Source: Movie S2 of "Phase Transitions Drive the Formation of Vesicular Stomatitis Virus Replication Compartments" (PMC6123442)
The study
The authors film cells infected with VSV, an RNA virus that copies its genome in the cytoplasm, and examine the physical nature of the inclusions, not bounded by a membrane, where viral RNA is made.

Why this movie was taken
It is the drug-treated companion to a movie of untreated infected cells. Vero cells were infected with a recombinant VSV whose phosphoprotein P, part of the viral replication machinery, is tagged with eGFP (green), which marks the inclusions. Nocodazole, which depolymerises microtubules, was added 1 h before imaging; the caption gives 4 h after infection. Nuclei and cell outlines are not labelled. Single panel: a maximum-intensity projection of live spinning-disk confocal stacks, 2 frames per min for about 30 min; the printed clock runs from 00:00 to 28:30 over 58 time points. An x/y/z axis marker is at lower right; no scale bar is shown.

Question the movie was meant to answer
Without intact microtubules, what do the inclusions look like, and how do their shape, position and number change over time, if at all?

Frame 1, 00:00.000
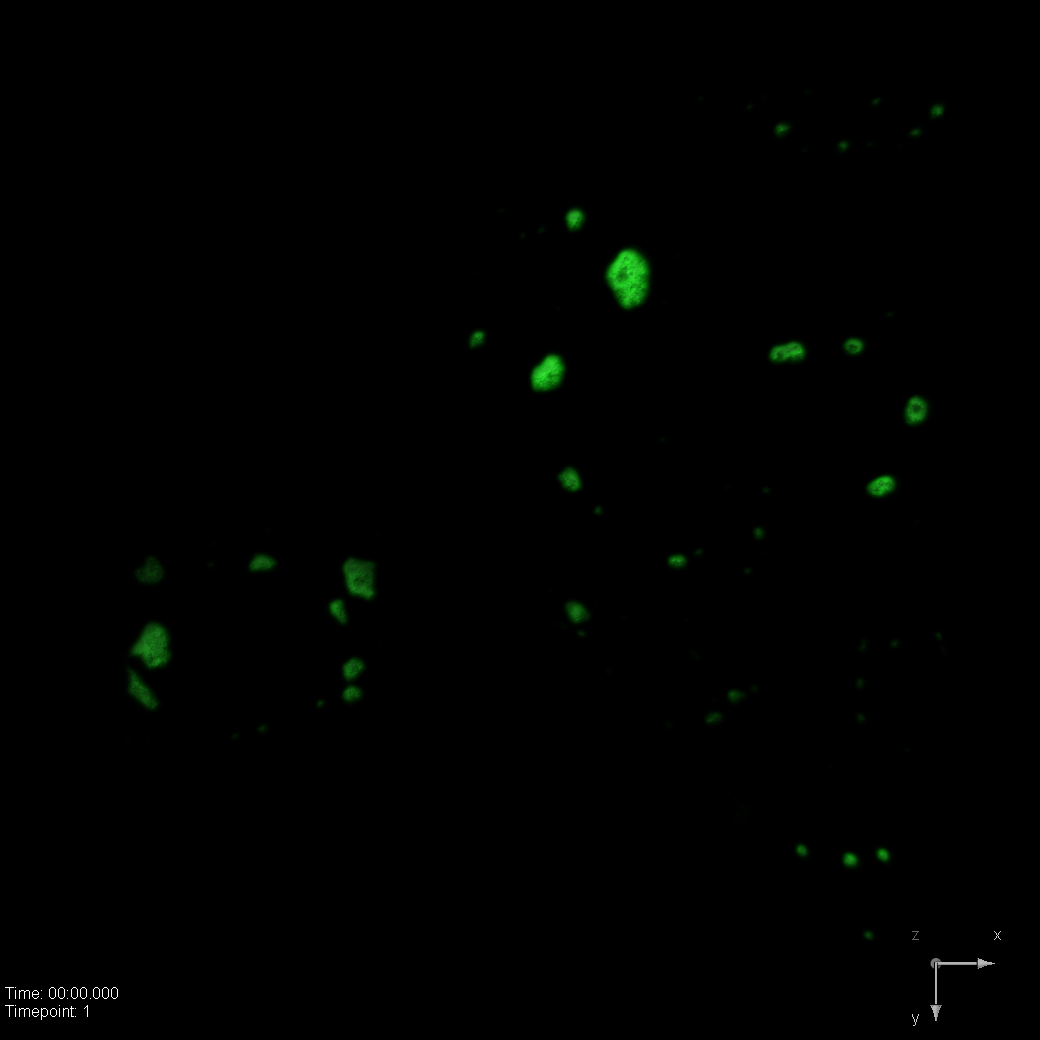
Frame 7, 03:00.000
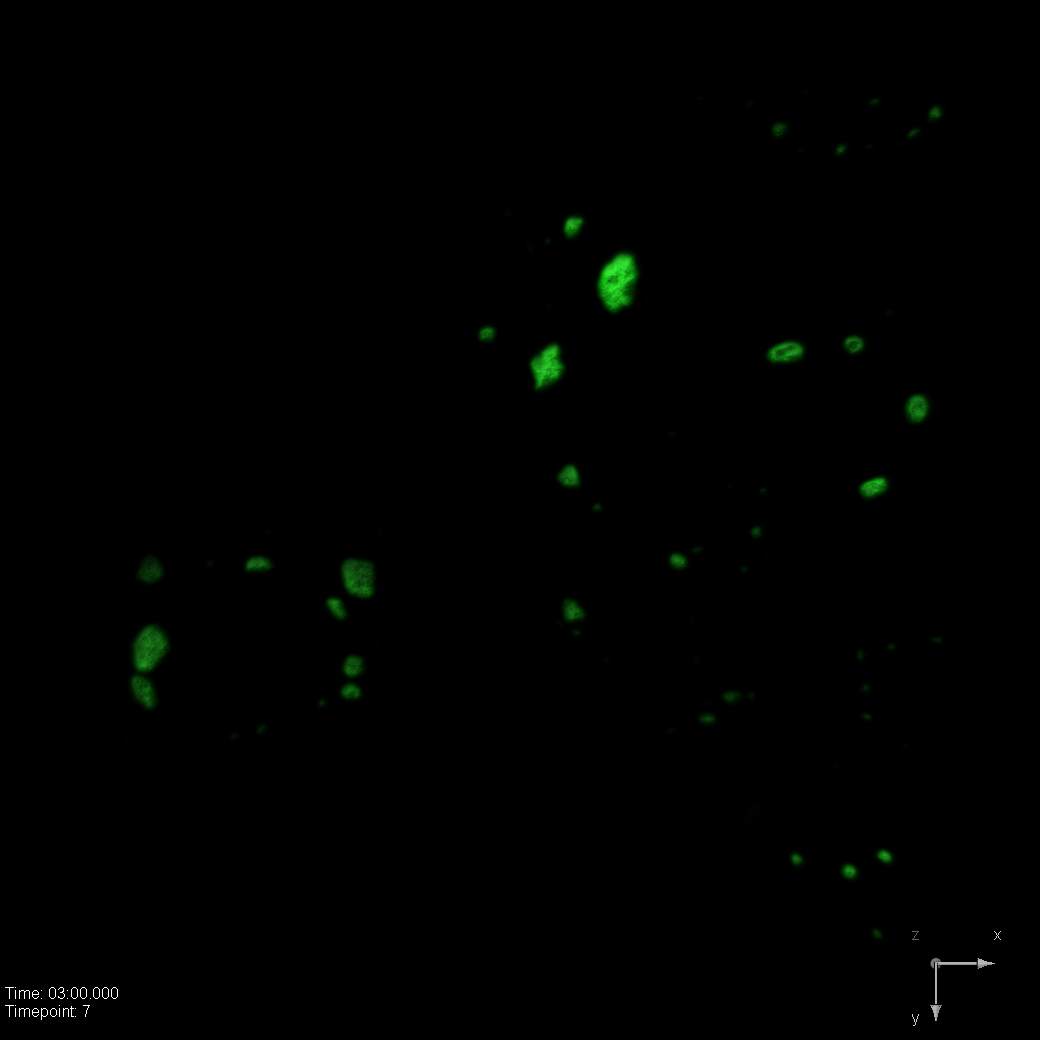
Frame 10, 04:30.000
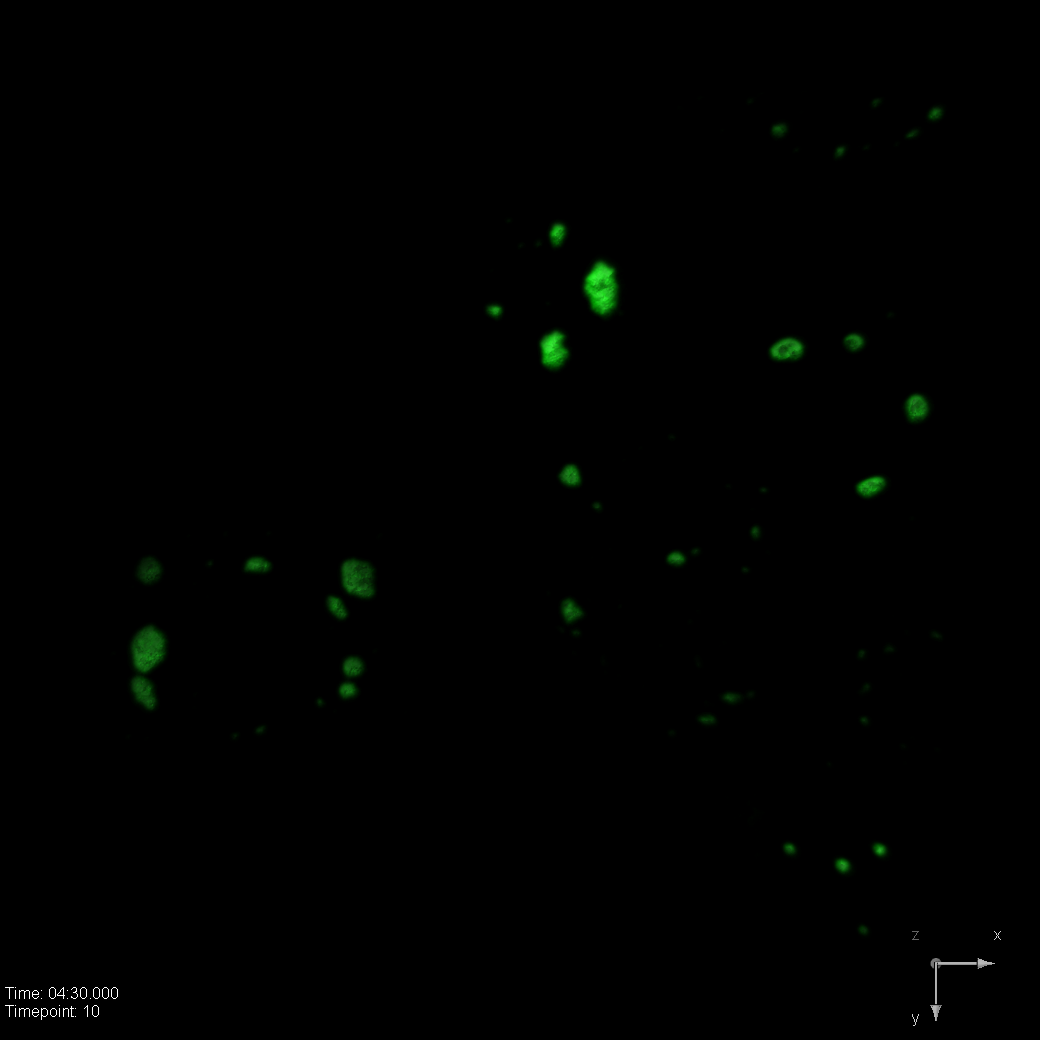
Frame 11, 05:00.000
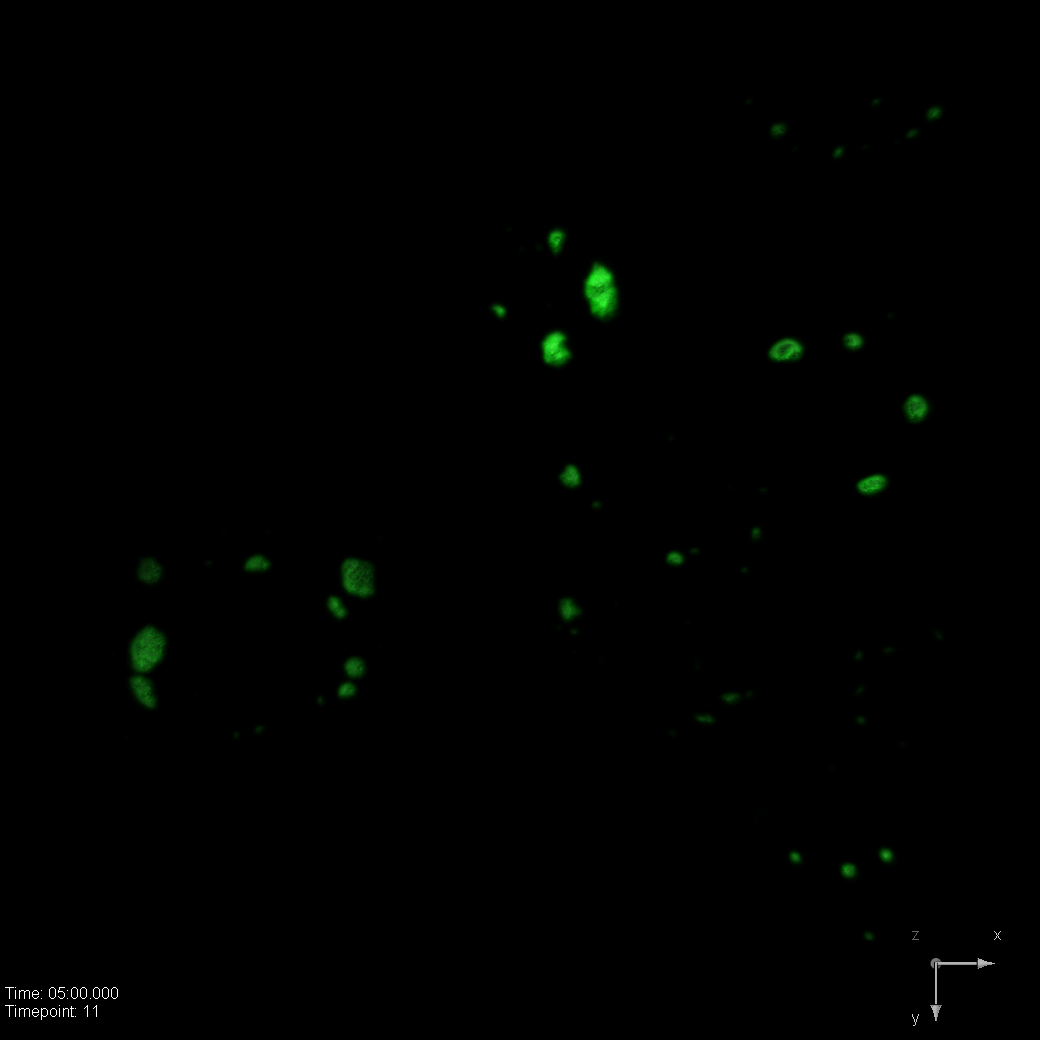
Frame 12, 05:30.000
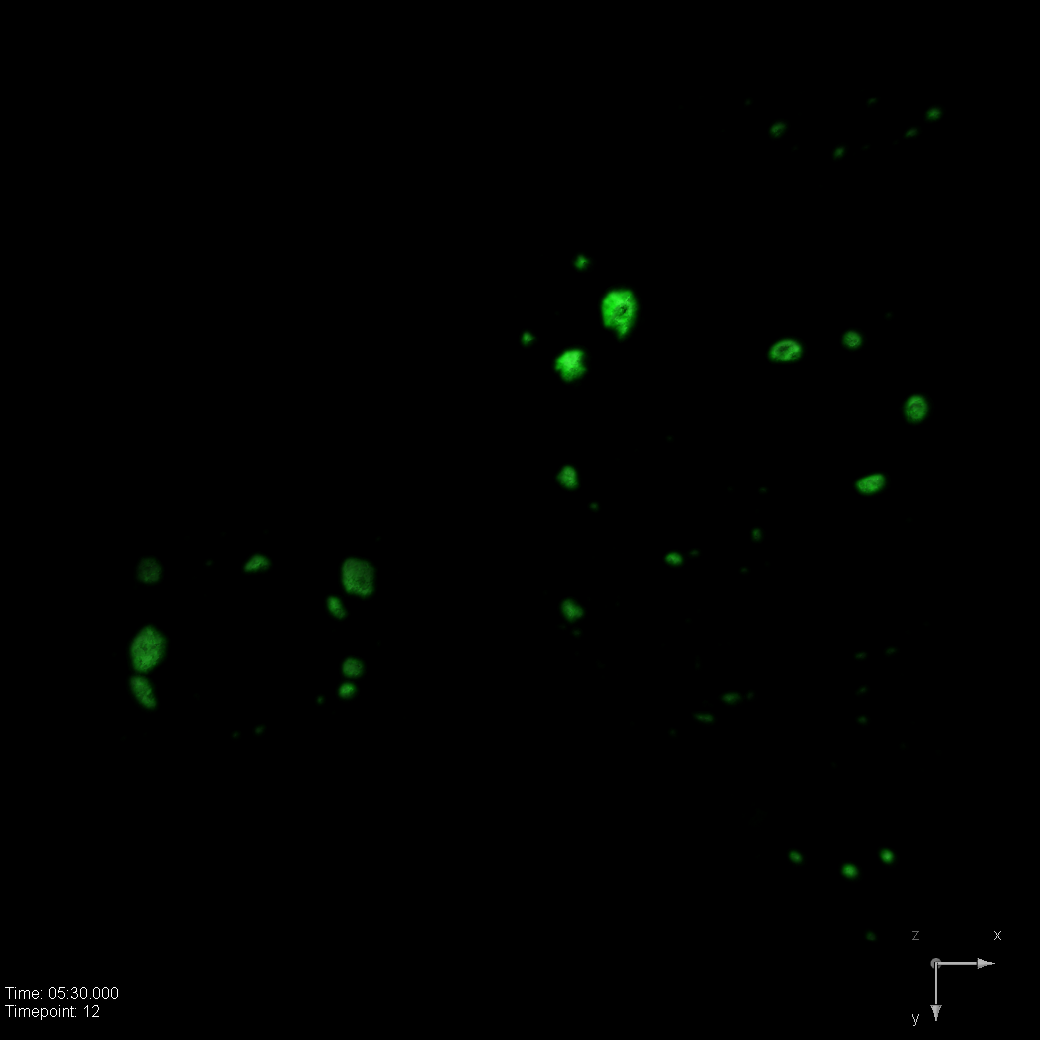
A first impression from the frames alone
One inclusion closes its cavity while another in the same group opens a durable one. Frames: the upper body starts with two P-poor holes, which become one, then a clear ring, and by about frames 40 to 43 the hole is no longer evident. The lower body begins compact and elongated, gains a clear centre around frame 16 and stays hollow to the end. Knowledge: RNA-protein condensates can form internal vacuoles when composition changes, and can trap dilute phase. Inference: opposite behaviour in bodies that probably share a cytoplasm argues for local composition, such as nascent RNA or nucleocapsid load, rather than one global change. Turning of a cup or torus remains a strong alternative.

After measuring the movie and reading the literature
Dark centres come and go in viral droplets
In one nocodazole-treated culture infected with VSV, one of four neighbouring viral droplets lost a dark centre that had lasted about 16 minutes, two others lost fainter ones early, and the fourth slowly gained one, but a projected movie cannot tell a real cavity from a turning ring.

The decisive test cannot be run: this movie is a projection, with no depth and no membrane or RNA label. What follows is what is seen in four neighbouring droplets of one movie, and what may be inferred.

VSV copies its RNA in liquid droplets marked here by eGFP-P. The paper describes those in nocodazole as rounded and generally still. In this group their interiors change. The upper droplet starts peanut-shaped with shallow dark pockets, rounds up, and from about frame 5 to 37 has one large dark centre, up to half as deep as its rim is bright. It goes in about two minutes. The lower droplet, about 160 pixels away, starts solid and elongated, rounds up, and becomes a ring between about frames 14 and 34. Its central-to-rim ratio falls from 1.16 to 0.75, while the upper one's rises from 0.83 to 1.37. Two more droplets, missed by the first reader, lose weaker dark centres within ten frames; one partly regains its own, and the other never has an enclosed hole by the depth measure. Two droplets outside the group stay solid. Saturation and a shared focus jump do not explain this, and bleaching of a few per cent per body cannot act in opposite directions.

The dark centre outlasts the fine texture, so it is a maintained structure. Turning of a fixed ring remains nearly as likely as a real cavity. In a crude model, flattened rings and cups would change outline and signal more than was measured, but a ring of rounder section would not. I slightly favour trapped pockets of cytosol or vesicle, lost later. Against this, no trapping event was filmed, and the hole was off-centre early as well as late, so travel to the edge is not shown. The first reader's inference of local RNA or nucleocapsid load is untested; opposite behaviour does not require it, and in nocodazole viral RNA has been seen around VSV inclusions.

The untreated movie shows only a shallow, flickering hole in one large body and scattered single frames, so one of three other movies repeats it weakly and no drug effect is claimed.

The passages and figures examined in the source paper do not report cavities, although Fig. 2a shows mottled inclusions. The nearest published case is bubbles crossing rabies Negri bodies, followed by P-excluding RSV granules. What is left as new is small: a lasting dark centre and its opposite in a neighbour, in VSV, once.

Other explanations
Turning of a fixed ring or cup, about 40%. For: texture gives no landmarks, so orientation cannot be followed; in the model a ring of near-round section tilted 60 to 90 degrees changes area by 0 to -8% and sum by +2 to -9%, close to U's -7% and -1%; L goes from elongated to round and R partly reopens. Against: flattened rings and cups lose 13-43% of area and 7-38% of sum at 60-90 degrees; a disc-like ring turning face-on should gain 36% in area and 32% in sum, where L gains 9% and loses 7%; L's long axis shortens (31 to 28 px). Only rigid simple shapes were modelled, with assumed pixel size (0.1 um) and axial blur.
Composition- or RNA-driven vacuole (the first reader's reading), about 10%. For: P-excluding mRNA granules are known in RSV. Against: in nocodazole VSV RNA is seen around the inclusions. No RNA channel, so untested. Opposite behaviour of neighbours does not require different composition.
Focus, sampling or display artefact, about 5%. For: projection of 0.37 um steps; per-body signal falls 3-8% in several bodies. Against: uncorrelated neighbours, no saturation, P and Q stay solid.

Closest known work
Nearest, opened: PMC5498545, rabies Negri bodies crossed by spherical bubbles in live cells, read by its authors as trafficked vesicles. Same: P-poor spheres within rhabdovirus liquid inclusions. Left as new: VSV, nocodazole, a dark centre lasting about 16 min in one droplet, and a neighbour gaining one.
Opened: PMC5601476, RSV granules of new mRNA and M2-1 that exclude N, P and L, grow, merge and disassemble. Same: P-excluding, dynamic. Differs: other virus family, contents identified there and unknown here.
Opened: PMC2891829, VSV RNA around inclusions in nocodazole; mostly against an RNA-filled centre.
Opened: PMC9767369, ring-like N stain is an antibody artefact; live eGFP-P here is not subject to it.
Search results only, not opened: PMC10949503 (RSV two-phase inclusions) and PMC8894376 (hollow protein-RNA condensates in vitro).

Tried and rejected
Saturation and a shared focus jump as causes. Bleaching as the cause: single bodies lose up to 8% but the dark centres change in opposite directions. Frame 51 as a jump (it is blank). Following texture to detect rotation failed. Flattened ring or cup turning fits poorly, round-section ring not excluded. Travel of U's hole to the edge: not steady. Drug versus no drug comparison: too few independent droplets, one movie each.

